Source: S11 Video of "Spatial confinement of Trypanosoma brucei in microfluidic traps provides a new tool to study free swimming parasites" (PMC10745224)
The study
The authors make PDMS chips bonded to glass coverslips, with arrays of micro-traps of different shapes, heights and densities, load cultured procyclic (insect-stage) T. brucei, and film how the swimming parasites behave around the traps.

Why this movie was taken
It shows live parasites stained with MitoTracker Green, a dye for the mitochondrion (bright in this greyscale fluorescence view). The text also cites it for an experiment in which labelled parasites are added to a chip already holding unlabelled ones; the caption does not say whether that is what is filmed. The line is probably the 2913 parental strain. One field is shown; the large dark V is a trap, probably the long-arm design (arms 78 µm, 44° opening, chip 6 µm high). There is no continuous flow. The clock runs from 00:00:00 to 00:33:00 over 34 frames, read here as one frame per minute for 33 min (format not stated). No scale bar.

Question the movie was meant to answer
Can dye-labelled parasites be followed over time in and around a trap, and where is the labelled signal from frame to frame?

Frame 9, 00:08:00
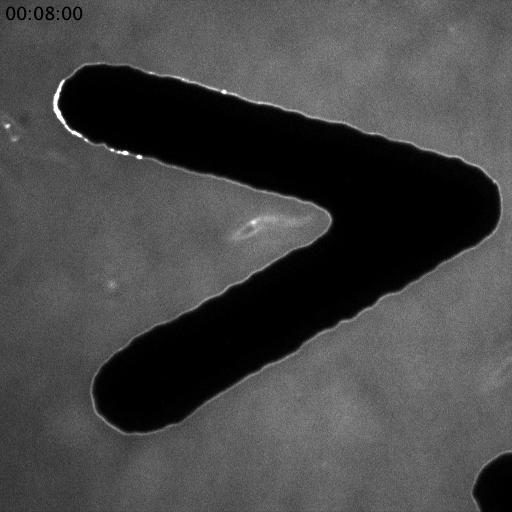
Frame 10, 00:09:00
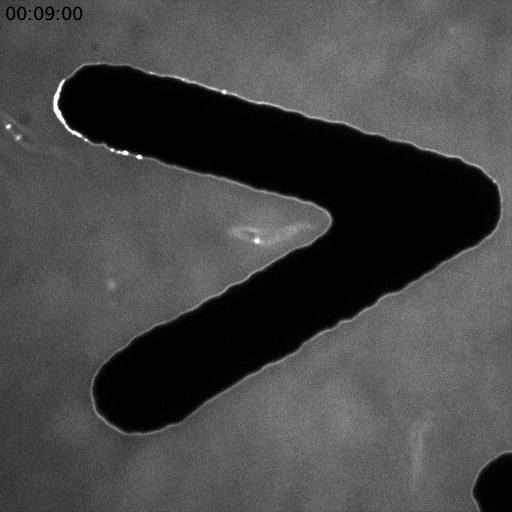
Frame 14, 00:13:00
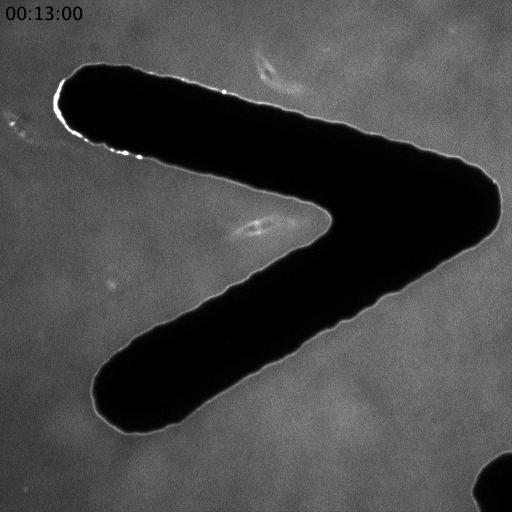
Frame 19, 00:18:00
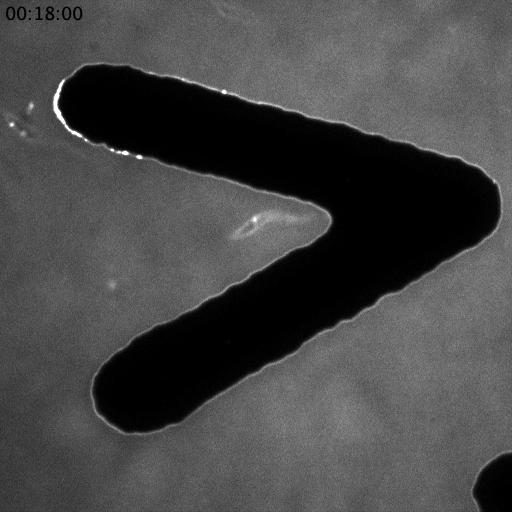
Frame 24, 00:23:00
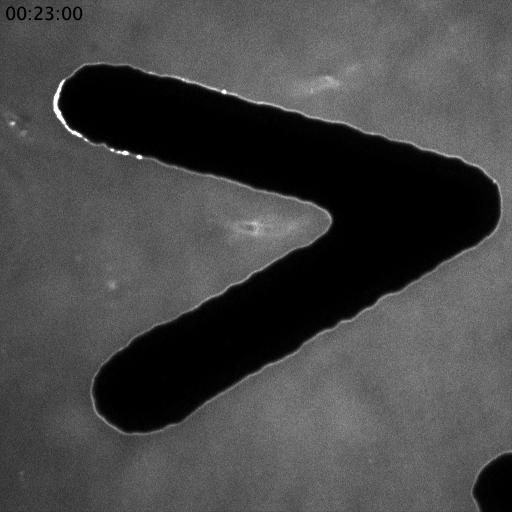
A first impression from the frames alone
Trapped cell switches between two mirror-image bows, with the brightest mitochondrial stretch always on the outer flank. Seen: the body bows toward the lower arm (09:00, 14:00, 21:00, 27:00-30:00) or the upper arm (08:00, 11:00-12:00, 16:00-19:00, 22:00, 32:00). Straighter views with a bright crosspiece occur between some bows (10:00, 13:00, 31:00). The bright spot moves only about 3 µm, yet lies on the convex side in each clear bow. Inference: a body with fixed curvature and a fixed bright flank is turning over about its long axis in place. In-plane bending would leave the spot on the same flank. The bright spot may therefore serve as an internal roll marker, so rolling of a confined trypanosome could be read from a mitochondrial dye alone.

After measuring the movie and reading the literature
Trapped trypanosome flips over between mirror-image bends
One parasite held in the corner of a V-shaped trap shows two mirror-image bent shapes, with the same bright piece of its mitochondrion on the outer side in all 18 clearly bent frames, as expected if a curved cell keeps turning over about its long axis.

The decisive test, fast or three-dimensional imaging, cannot be run on this movie. What can be seen is one cell at one frame per minute.

A trypanosome is an asymmetric, curved cell. If it bends from side to side like a fish, a mark on one flank lies outside one bend and inside the other. If it keeps its curve and turns over, the mark stays on the outer side. Here a MitoTracker-stained cell stays near the inner corner of a V, with a bright knot beside a dark hole in its mitochondrion.

The observation holds for this cell. With bow measured away from the knot and flank from the hole, the knot is on the convex side in 18 of 18 clear bows (9 up, 9 down, 8 runs), and in 27 of 30 measurable frames; f11, f24 and f25 disagree. The cut-offs were set after seeing the data.

The rest of the pattern mirrors too. With the knot and its mirrored point masked, up and down bows match better after reflection in 81 of 81 pairs, against 0 of 72 same-sense pairs. When the match was also allowed to bend in plane, reflection still won 78 of 81 against 4 of 72. These pairs come from 18 frames, so they are not independent, but simple in-plane bending with a fixed bright flank fits poorly.

The best explanation, inferred, is turning over about the long axis. Full rolling and rocking between two faces fit equally. Bow depth varies, so the cell is not rigid. A near-symmetric mitochondrion whose outer rim always brightens remains a weak rival.

One part of the first reading is doubtful. In 7 of 9 straight or crosspiece frames tested, a sum of one up and one down bow fits best; f5 and f32 do not separate. Those views may be time blends, as the cited 20-frame bursts would allow, or true intermediate views.

Repetition is untested. S5, S6 and S7 are bright field; two passing views in S11 agree by eye and one is ambiguous.

The source paper shows MitoTracker stills and counts, not turning (Figs 3 and 6-10). Rotation itself is known: from asymmetric shape, at about 1 Hz in an optical trap, and in 3D at 200 Hz. What remains new is modest: in one trap-held cell, an ordinary mitochondrial dye shows which face is up. Filming many cells fast would show whether the mark is general.

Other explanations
1. In-plane bending with a fixed bright flank. Predicts the spot on the inner side in one bow class: 0/18. With free in-plane bending allowed, the unreflected match still loses in 78/81 pairs. For it: 3/81 pairs, and bow depth does vary. 0.03.
2. Two bright nodes or a transverse hoop, each end brightening on the outer side (stretch, focus), with in-plane bending. For: crosspiece frames show both ends bright (f11 92/92). Against: the rest of the pattern also mirrors with both node positions masked. A nearly symmetric network whose outer rim always looks different could still imitate this; not fully excluded without z or fast imaging. 0.08.
3. Bright region moving across the network between minutes. Against: same place beside the same hole, tied to bow direction, and the masked pattern mirrors. 0.01.
4. Wall halo, drift, saturation or tracing artefact. Against: static trap, spot clear of the wall, independent landmark agrees. 0.01.
5. Crosspiece as a true intermediate roll view: compatible with the main explanation. The mixture fit has no known intermediate view as a control and cannot exclude it.

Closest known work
Nearest: PMC4180810 (opened): optically trapped T. brucei brucei rotate at about 1 Hz or writhe irregularly. Same: rotation of a confined cell. Different: laser trap, high-speed imaging, no mitochondrial marker in the passages read.
PMC3499580 (opened): high-speed fluorescence and pillar arrays show rotation about the long axis caused by body asymmetry; surface label.
PMC5308837 (opened): procyclic cells have a chiral shape and rotate while swimming; free cells.
PMC6737910 (opened): 200 Hz multifocal fluorescence in 3D; forward cells rotate on the long axis, tumbling cells keep a 'locked' curved part; a better method than one spot.
PMC7987620 (opened): thin-layer confinement; passages read do not treat roll.
PMC10745224 (source, opened): trap behaviour, no roll.
Left as new: reading two opposite faces of one trap-held cell from a mitochondrial dye alone. No paper doing this came up in the searches, which are limited to open papers' titles and abstracts.

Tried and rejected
Ridge tracing snapped to the bright rim and biased the offset (21/30 convex); replaced by the hole-referenced measure. One script failed on syntax. The first mirror test left the spot in and so could not by itself show that the whole pattern mirrors; redone with the spot masked and with in-plane bending allowed. f17 gained little from reflection unmasked (0.08) but 0.49-0.53 when masked. The mixture fit failed to separate f5 and f32, was not run on f16 and f22, and favours no firm conclusion on crosspiece frames. S5, S6 and S7 are bright field; S5 shows a corner cell with changing bends, S6 a similar bow kept for many seconds, neither informative on roll. Rate, handedness and full turn cannot be tested at one frame per minute. 'Posterior' for the left end is inferred from shape, not a marker.

